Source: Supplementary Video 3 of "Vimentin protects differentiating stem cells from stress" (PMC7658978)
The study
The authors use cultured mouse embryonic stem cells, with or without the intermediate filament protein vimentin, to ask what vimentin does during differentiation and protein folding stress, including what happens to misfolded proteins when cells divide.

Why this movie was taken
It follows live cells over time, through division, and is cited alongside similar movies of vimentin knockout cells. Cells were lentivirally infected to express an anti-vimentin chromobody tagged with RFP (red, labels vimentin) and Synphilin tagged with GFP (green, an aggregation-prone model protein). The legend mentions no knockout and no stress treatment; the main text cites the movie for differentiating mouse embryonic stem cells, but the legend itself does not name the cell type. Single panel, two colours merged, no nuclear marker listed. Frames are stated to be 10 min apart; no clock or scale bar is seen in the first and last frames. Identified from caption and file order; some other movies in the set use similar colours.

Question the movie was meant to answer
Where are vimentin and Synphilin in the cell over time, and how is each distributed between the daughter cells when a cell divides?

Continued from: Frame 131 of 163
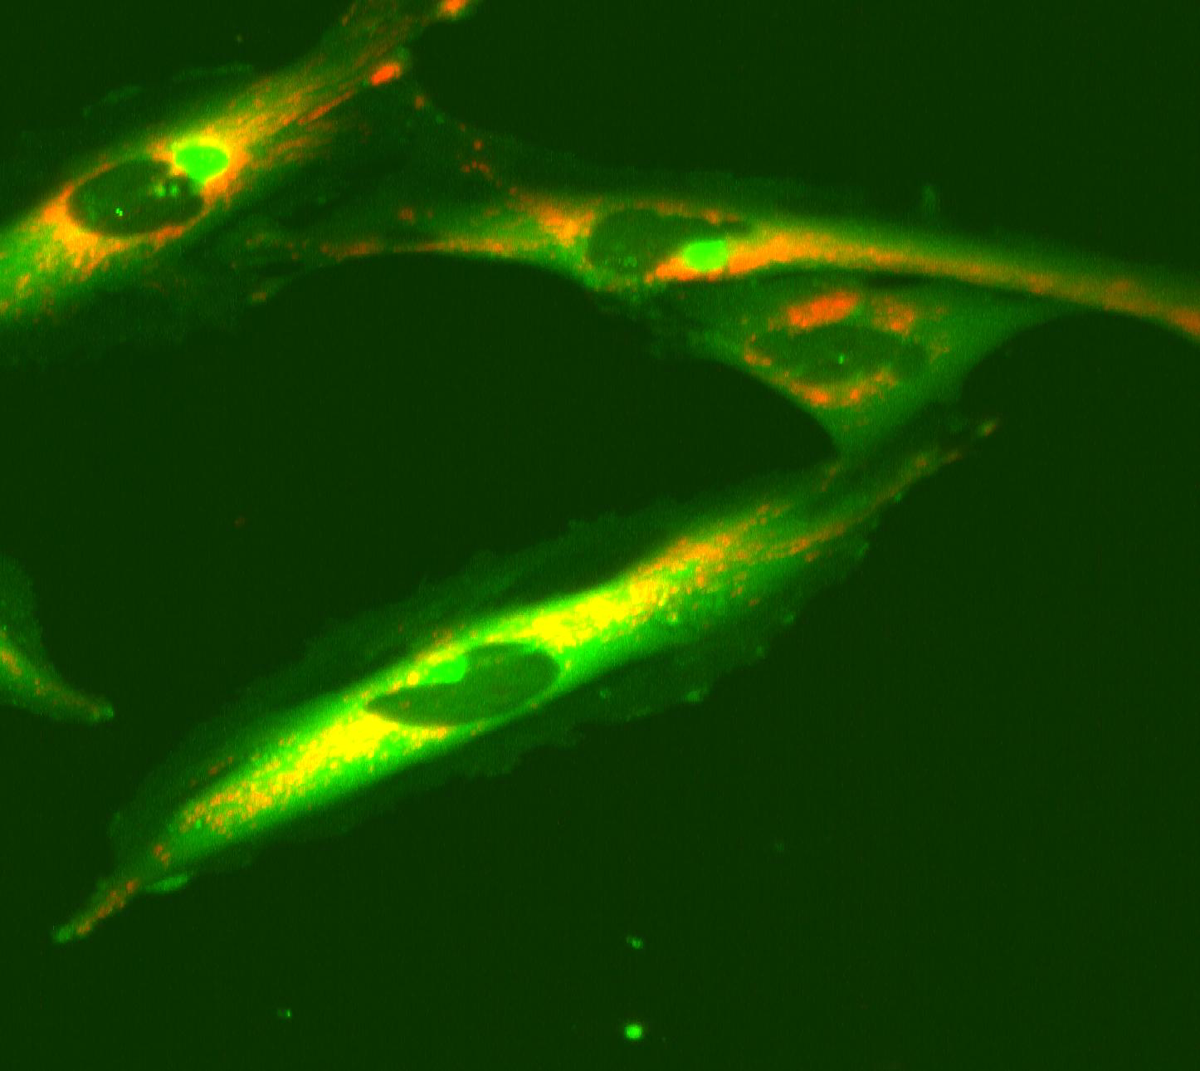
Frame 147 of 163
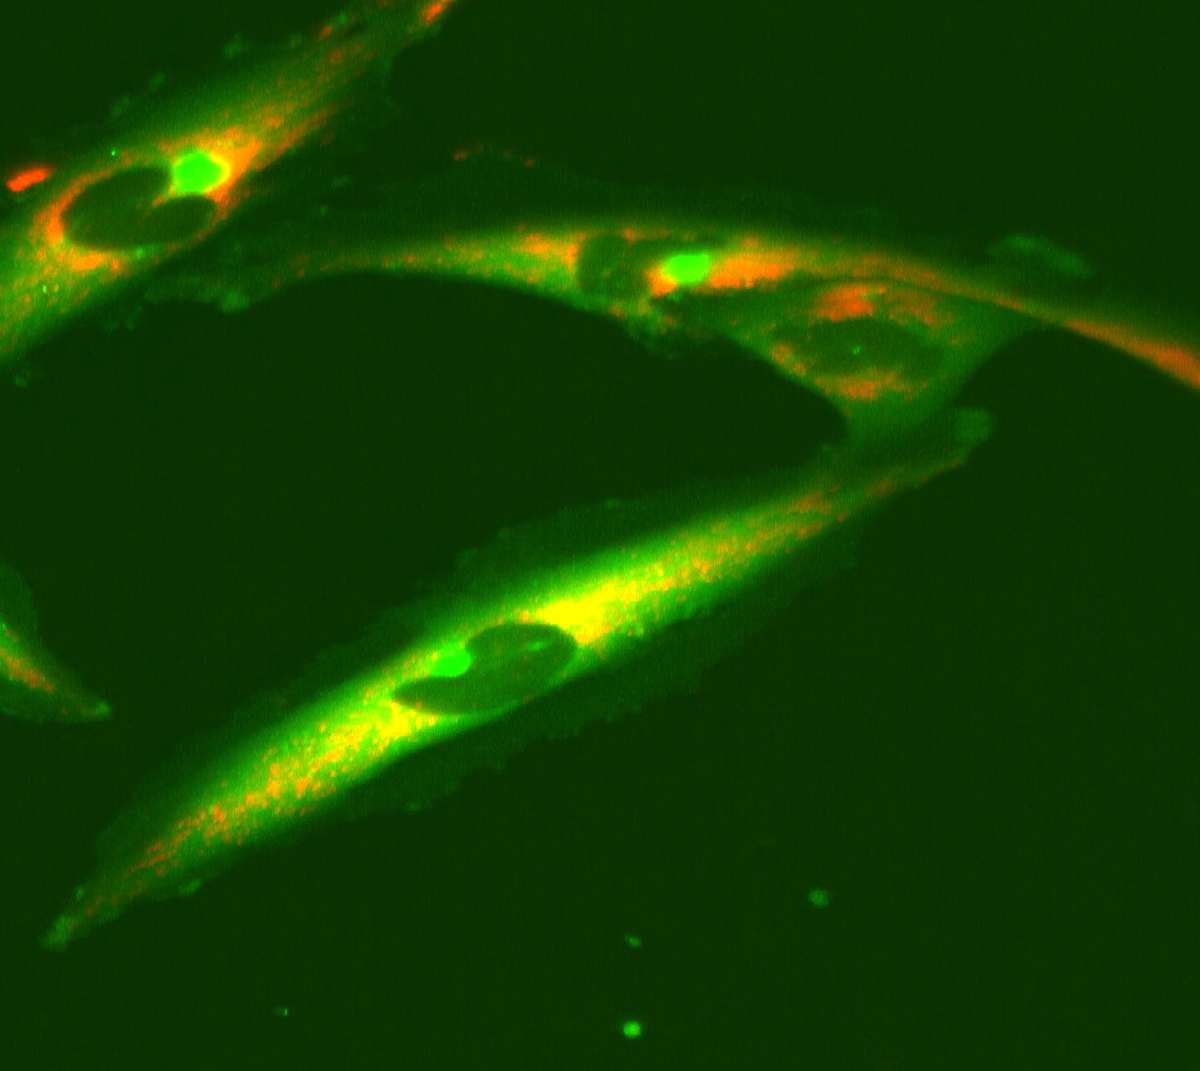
Nuclei and inclusions keep shaping each other. In the upper neighbour, the small Synphilin bodies leave the nuclear area during this interval without clearly joining the inclusion: a pair emerges on the inclusion's other side within about 40 minutes and stays separate beside it, and another body moves across the nucleus to its far margin. Bodies this close can evidently pass an inclusion rather than fuse, perhaps at a different height in the cell. Vimentin then fills a deep nuclear notch there, running up to the inclusion. In the lower cell, the nucleus slides along the axis while the inclusion moves much less, and the notch deepens. That fits a nucleus deforming around a stiffer or better-anchored body.

The larger daughter's inclusion advances slightly and stays caged at the nucleus's trailing side. Its front tapers and loses the long vimentin strand, so any tension there was probably temporary. Its rear process thins and bends, separating the perinuclear vimentin from a dense distal bundle.

The smaller daughter's upper vimentin band loosens. A tiny Synphilin spot travels with its nucleus without growing, so the sisters remain unequal more than 18 hours after division.

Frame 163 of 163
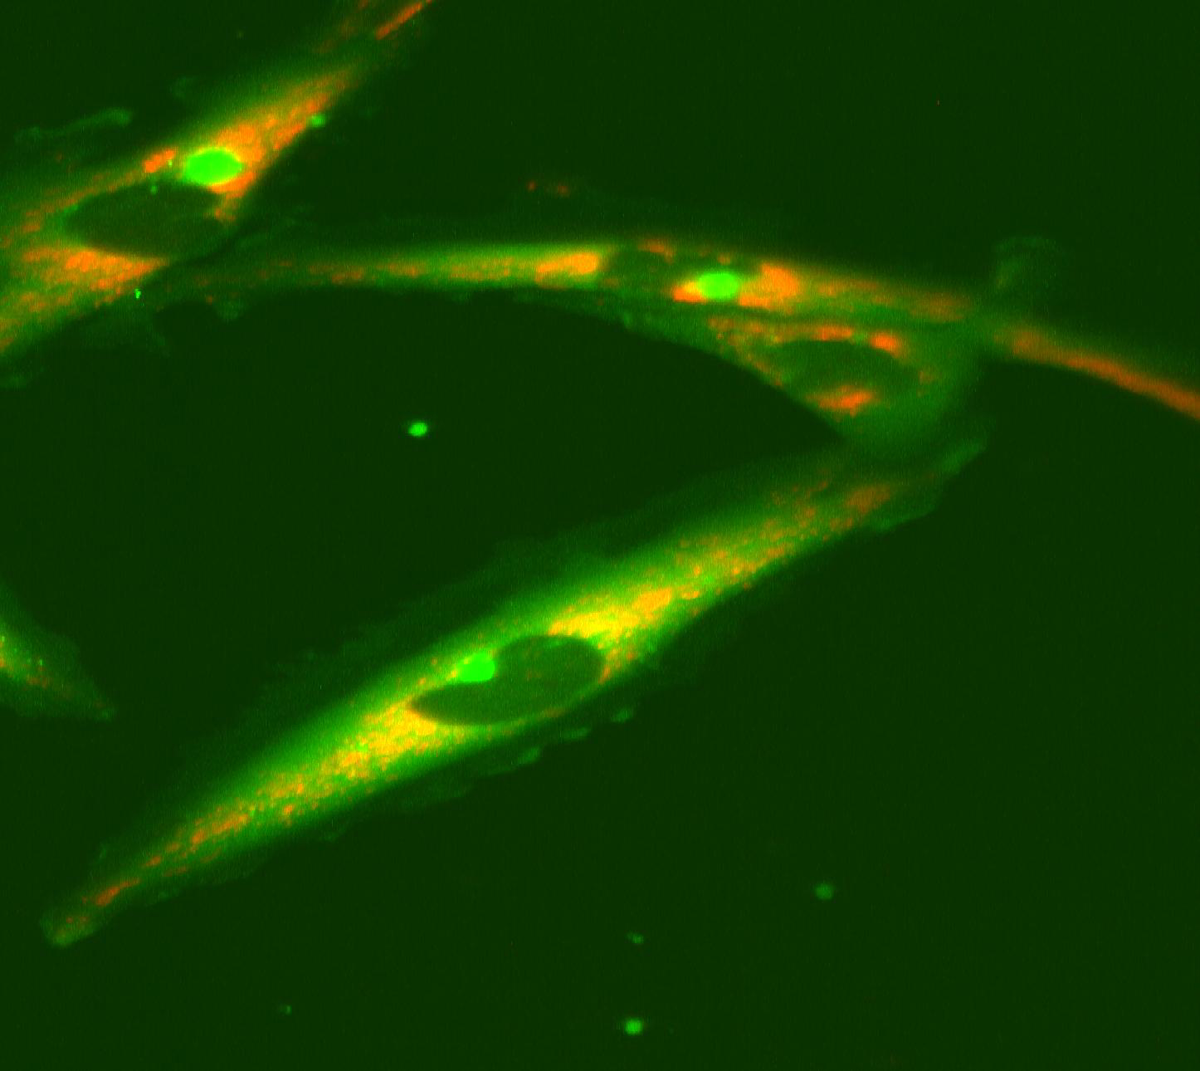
More than 21 hours after division, the larger daughter still carries one compact, caged Synphilin inclusion and the smaller has none. The smaller one's tiny Synphilin spot is no longer visible, so it never seeded an inclusion, while its upper vimentin band breaks into a thin strip and a clump. One-sided inheritance remains the best reading, though it rests on a single division in which the inclusion was out of sight for about 30 minutes. The inclusion looks smaller late on, but Synphilin fades across the whole field, so this need not be clearance.

In the upper neighbour, a second vimentin-rich clump with little Synphilin comes in from the cell's outer side, reaches the nuclear edge within about 30 minutes, then drifts in beside the inclusion. The earlier outlying clump stays at the cell's far tapered end, so the two are different bodies; the newcomer could be a captured fragment. Meanwhile the deep nuclear notch smooths out, so the indentation is reversible and probably reflects local crowding or tension. In the lower cell, nucleus and inclusion now shift together and the notch persists, consistent with slack coupling.

The larger daughter's nucleus and inclusion edge back from the upper neighbour as vimentin extends into its tapered front.

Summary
Synphilin exists as a diffuse cytoplasmic pool and as compact inclusions beside the nucleus. Vimentin surrounds the inclusions and bundles into processes. Inclusions travel with migrating nuclei, though with slack. Thin lamellae usually advance first, filled with diffuse Synphilin, and vimentin follows.

The branched cell crawls with its inclusion until about 3.8 h, then contracts, detaches and by 4.5 h has rounded up. The inclusion stays visible as one bright patch until about 4.8 h, is lost at 5.0–5.3 h as the whole cell dims, and the cell divides at about 5.3 h. By 5.5 h the larger daughter shows one compact body, and by 7.8 h vimentin surrounds it. The smaller daughter rebuilds a vimentin network without a comparable body. This difference lasts until the end at 27 h, through migration, polarity reversal and loss of long processes.

The upper neighbour keeps its caged inclusion throughout; it also captures a Synphilin particle from outside, which drifts over its nucleus toward the inclusion over many hours. The lower cell's nucleus is notched from the start, and a smaller inclusion is later resolved in that notch. Neither neighbour visibly divides, and no main inclusion visibly dissolves.

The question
The movie largely answers it for one division. In interphase, vimentin concentrates around the nucleus and inclusion and extends into processes, while Synphilin forms an inclusion plus a diffuse pool (frames 1, 48, 99, 163). At division, the compact inclusion appears in only one daughter, while both receive diffuse Synphilin and vimentin. The larger, inclusion-bearing daughter holds about two-thirds of the measurable vimentin (frames 44–56), probably an underestimate because its signal is clipped. Its share of total Synphilin is similar just after division, so much of the vimentin bias may reflect its greater size.

One-sided inheritance is the best reading. The inclusion is out of sight only in frames 31–33, probably because the rounded cell leaves focus, and its projected size afterwards is close to that before rounding. Fast dispersal and re-formation is not excluded. In other cells, aggresomes associate with one spindle pole and pass to one daughter [PMC1750924]. In the paper's vimentin-knockout movie, scattered Synphilin foci go to both daughters, but that cell is rounder and never forms one large inclusion, so the comparison does not isolate how vimentin acts. This movie alone cannot show that vimentin causes the asymmetry.

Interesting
1. The inclusion-free daughter forms no comparable body for over 21 h despite its diffuse Synphilin. New inclusions may need a seed or a threshold concentration. The absence is clear; the reason is a guess. Measuring diffuse Synphilin per cell volume, or photoconverting the parental inclusion before mitosis, would separate old material from new.

2. Nuclei notch around inclusions and slide past them, and the upper neighbour's deep notch later smooths out. The inclusion may be stiff or anchored by centrosome and filaments. I am moderately confident of indentation, less so of its cause. Three-dimensional imaging with lamin and centrosome markers, plus microtubule depolymerisation, would test this.

3. Small Synphilin bodies reach the upper neighbour's inclusion, yet some pass it and stay separate. They may ride at another height or be enclosed in membrane, since one came from outside. Confidence in the path is good, in its depth low; a membrane or endosome marker with three-dimensional imaging would tell.

4. Vimentin segments move both inward and outward along thinning processes, and some stay with detached tips. Cells may lose vimentin this way, though ownership of the tips is uncertain. Membrane labelling with differently tagged cells would settle ownership; laser-cutting processes would test recoil against transport.

